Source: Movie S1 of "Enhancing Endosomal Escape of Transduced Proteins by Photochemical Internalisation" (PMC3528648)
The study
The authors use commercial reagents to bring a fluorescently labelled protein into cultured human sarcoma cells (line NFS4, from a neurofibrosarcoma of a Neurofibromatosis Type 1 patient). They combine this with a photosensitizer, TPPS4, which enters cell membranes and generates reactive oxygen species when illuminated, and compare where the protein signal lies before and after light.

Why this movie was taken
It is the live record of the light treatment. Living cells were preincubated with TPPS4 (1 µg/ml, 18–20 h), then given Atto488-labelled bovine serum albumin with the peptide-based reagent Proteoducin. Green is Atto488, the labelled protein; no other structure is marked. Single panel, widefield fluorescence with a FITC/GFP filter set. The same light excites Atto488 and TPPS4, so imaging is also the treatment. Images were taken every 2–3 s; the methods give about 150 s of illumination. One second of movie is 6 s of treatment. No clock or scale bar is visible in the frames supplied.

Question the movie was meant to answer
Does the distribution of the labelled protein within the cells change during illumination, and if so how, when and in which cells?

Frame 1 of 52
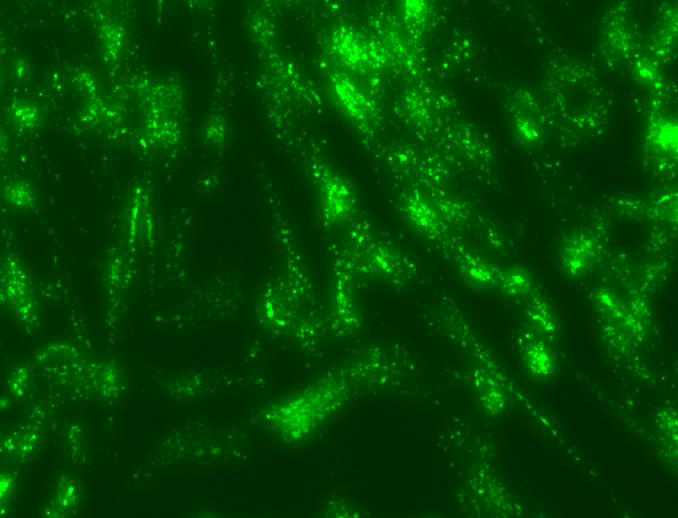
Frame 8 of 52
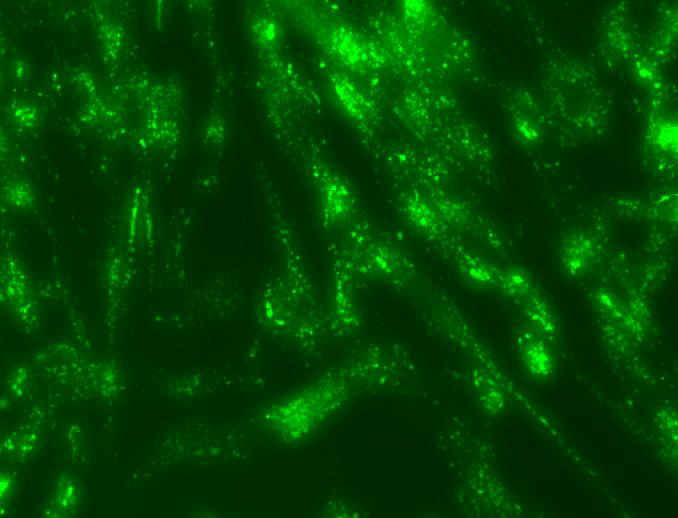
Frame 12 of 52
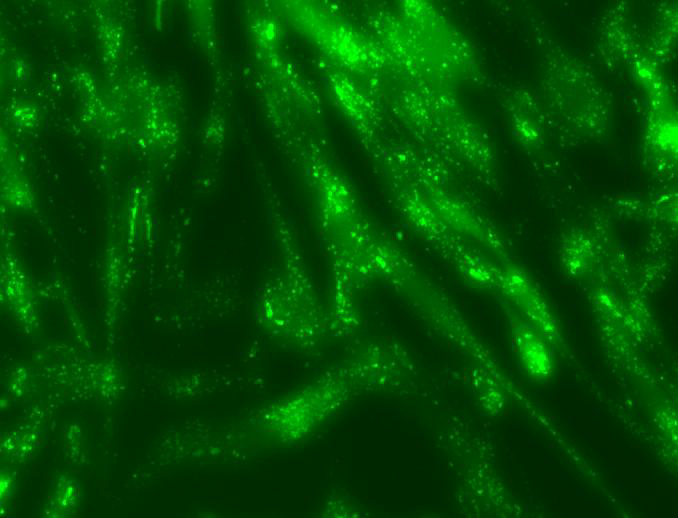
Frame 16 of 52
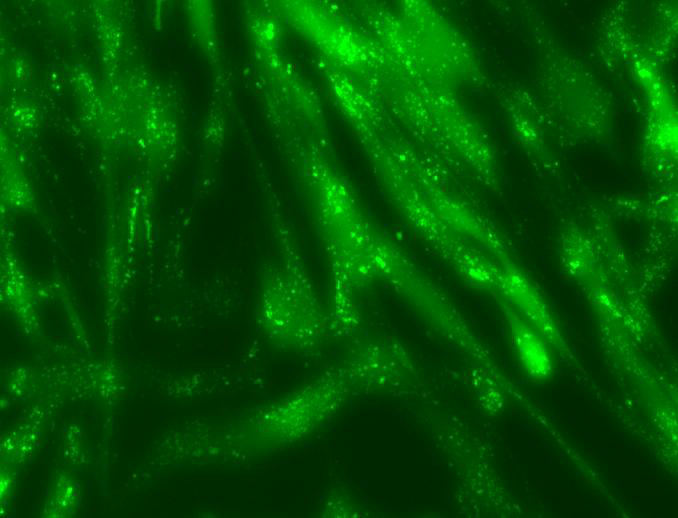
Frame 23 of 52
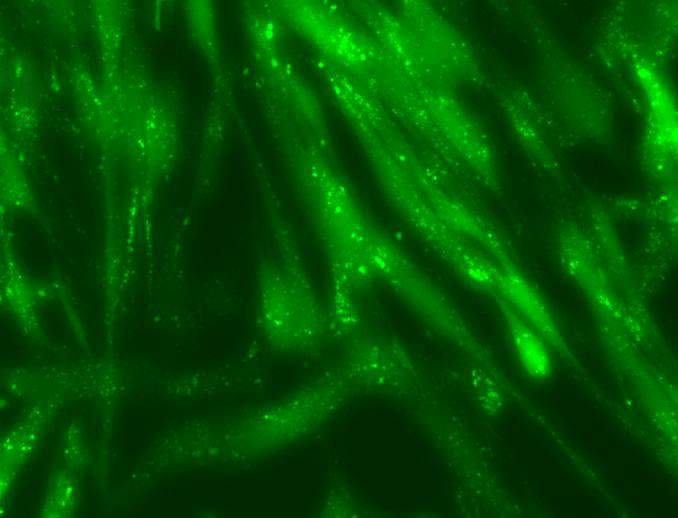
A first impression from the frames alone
Diffuse signal rises before the visible puncta empty, and appears first in puncta-poor zones. Seen: by frames 8-9 a smooth glow covers the puncta-poor part of the top group and begins along the slender process, while nearly all nearby puncta still look intact. Most cells are visibly hazy by frames 12-14, but puncta are lost fastest only afterwards, around frames 15-23. If visible puncta were the only source, gain and loss should mirror each other. Inference: the first free signal may come from many dim, strongly quenched or out-of-focus vesicles; from partial leakage hidden by dequenching; or from small labelled fragments that leave before intact albumin. A different source is also possible: sulfonated porphyrins are known to redistribute from lysosomes and brighten on illumination, so TPPS4 emission or a photoproduct would contribute if the filter passes it.

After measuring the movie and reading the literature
Cell-wide glow rises before bright dots fade
In one movie of light-treated cells, the cell-wide glow was half up several frames (roughly 10-30 s) before the dots beside it had half faded, for about nine in ten of the 381 dots measured, and total light rose by about half; what makes the glow brighter is untested.

The tests that would settle the cause cannot be run: there is no sensitizer-only image, no narrow green band, no lifetime and no second movie. What follows is one field.

The reader's main point, that the glow rises before the dots empty, holds. The glow is half up at about frame 12; the median dot reaches half contrast at about frame 21. The order holds in 106 of 117 tiles, and the median lag is the same in 88 unsaturated tiles. A synthetic movie in which glow mirrors dot loss gave no lag. The size of the lag is softer than it first looked. If released dye is lost faster than vesicle dye, the glow peaks early; correcting for this shrinks the lag from 7 frames (341 of 381 dots) to 3 (250 of 381) at the harshest rate tried. The order survives, the size does not.

Two parts fail. The glow does not start in puncta-poor zones: these led in 38 of 99 local blocks, fewer than half. It is easier to see on a dark ground. And the 14 dots near the early sheet are not intact: they are down about 19% at frame 8 and 32% at frame 9, and a saturated cluster beside them dims too.

Total light rises about 1.5-fold despite bleaching. Moving the same light should not do that in widefield, so something brightens. Relief of quenching during gradual leakage is my best guess, at about 45%. A toy model produces the lag and the falling gain per loss, but the version strong enough to match both predicts a 3-4-fold total rise, which is not seen, and few dots brighten first (12 of 424).

Sensitizer emission is a serious rival. The stated filters excite TPPS4 and pass red light to a monochrome camera, and such porphyrins leave vesicles on illumination. Against it, two of nine reagents gave no haze gain with the same sensitizer and light, though their vesicles may not have opened. Fragments leaving first is also open.

The paper shows before and after only; I found no timing or light balance in it, and S7 is not a fluorescence control. Redistribution of cargo and sensitizer, with intact and broken vesicles side by side, is known (PMC5360193), as is staged release (PMC4685267). What is left is a measured order and imbalance for this pairing: a modest new case of a known kind.

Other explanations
1. TPPS4 emission, leaving lysosomes and de-aggregating: about 25% as main cause, likelier as a share. FOR: the stated filters, BP 436 / LP 470, excite the porphyrin and pass red light to a monochrome camera (Soret match is established knowledge). Related porphyrins redistribute on light and are aggregated in vesicles (TPPS2a). In the 1 ring-shaped cell measured, the central hole (probably nucleus) ends brighter than its rim, though thickness can do that. AGAINST: 2 of 9 reagents (TransPassP, TurboFect) gave no significant haze gain with the same sensitizer and light, but vesicles may not have opened there and exposures were tuned; TPPS2a cells dim 25% in 5 min.
2. Small labelled fragments, or another easily released fraction, leave first: about 12%. FOR: about 20 h in endo-lysosomes. No test here separates sizes.
3. Released dye bleaches or leaves the cell faster, making haze peak early: about 8% as main cause. FOR: correction shortens the lag to 3 frames at 3% per frame. AGAINST: 250 of 381 dots still lag, and loss cannot raise total light.
4. Dim vesicles empty first: about 5%. AGAINST: 111 dim dots and 264 bright ones both stand at 0.81 at f12. Vesicles below detection stay possible.
5. Defocused vesicles or clipped clusters: about 4% alone, probable local contributor at the earliest sheet. AGAINST: same lag in unsaturated tiles.
6. Analysis, drift or gamma: about 1%.

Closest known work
Nearest opened: PMC5360193: TPPS2a, and Alexa488-saporin with TPPS2a, spread from vesicles on light; for the sensitizer, intact and disrupted vesicles coexist 1 min after. Left as new here: the frame-by-frame order of haze and dots and the total-light imbalance, for TPPS4 with albumin.
PMC4685267 (opened): time-lapse of light-triggered release; dots of FAM-RNA brighten, then vanish in seconds with cytosolic spread, read as pH rise before rupture. Differs: pH-sensitive dye and abrupt loss; here little pre-brightening and mostly gradual loss. It cites de Bruin 2008 (Alexa488-dextran and TPPS2a), not opened, which may contain the same kinetics.
PMC11050357 (opened): TPPS2a redistributes, is aggregated in vesicles, and dims 25% in 5 min; no cargo.
PMC2362156 (opened): TPPS4 moves from lysosomes to cytosol on light, citing Berg 1991 (not opened).
PMC7793540 (opened): review; oxidised endosomes become leaky.
PMC5519633 (opened): related chlorin delivery; passages searched gave nothing on timing.
PMC7156650 (search result only): siRNA release from damaged vesicles.

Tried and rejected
Puncta-poor-first: absent or reversed overall. Dim vesicles first: not among detectable ones. Flash before release: 12 of 424 above 1.2x. Larger smoothing scales (radius 10, 20): the lump term then includes haze shape and stays flat or rises, so it cannot measure puncta; those ratios (20.1 and -11.4) were not used. One script returned no output. Tiles where puncta barely fall have meaningless half-times and were excluded by preset limits. A strong-quenching toy model fits lag and ratio but fails on total rise. Nuclear filling: one cell, no nuclear marker, not pursued.

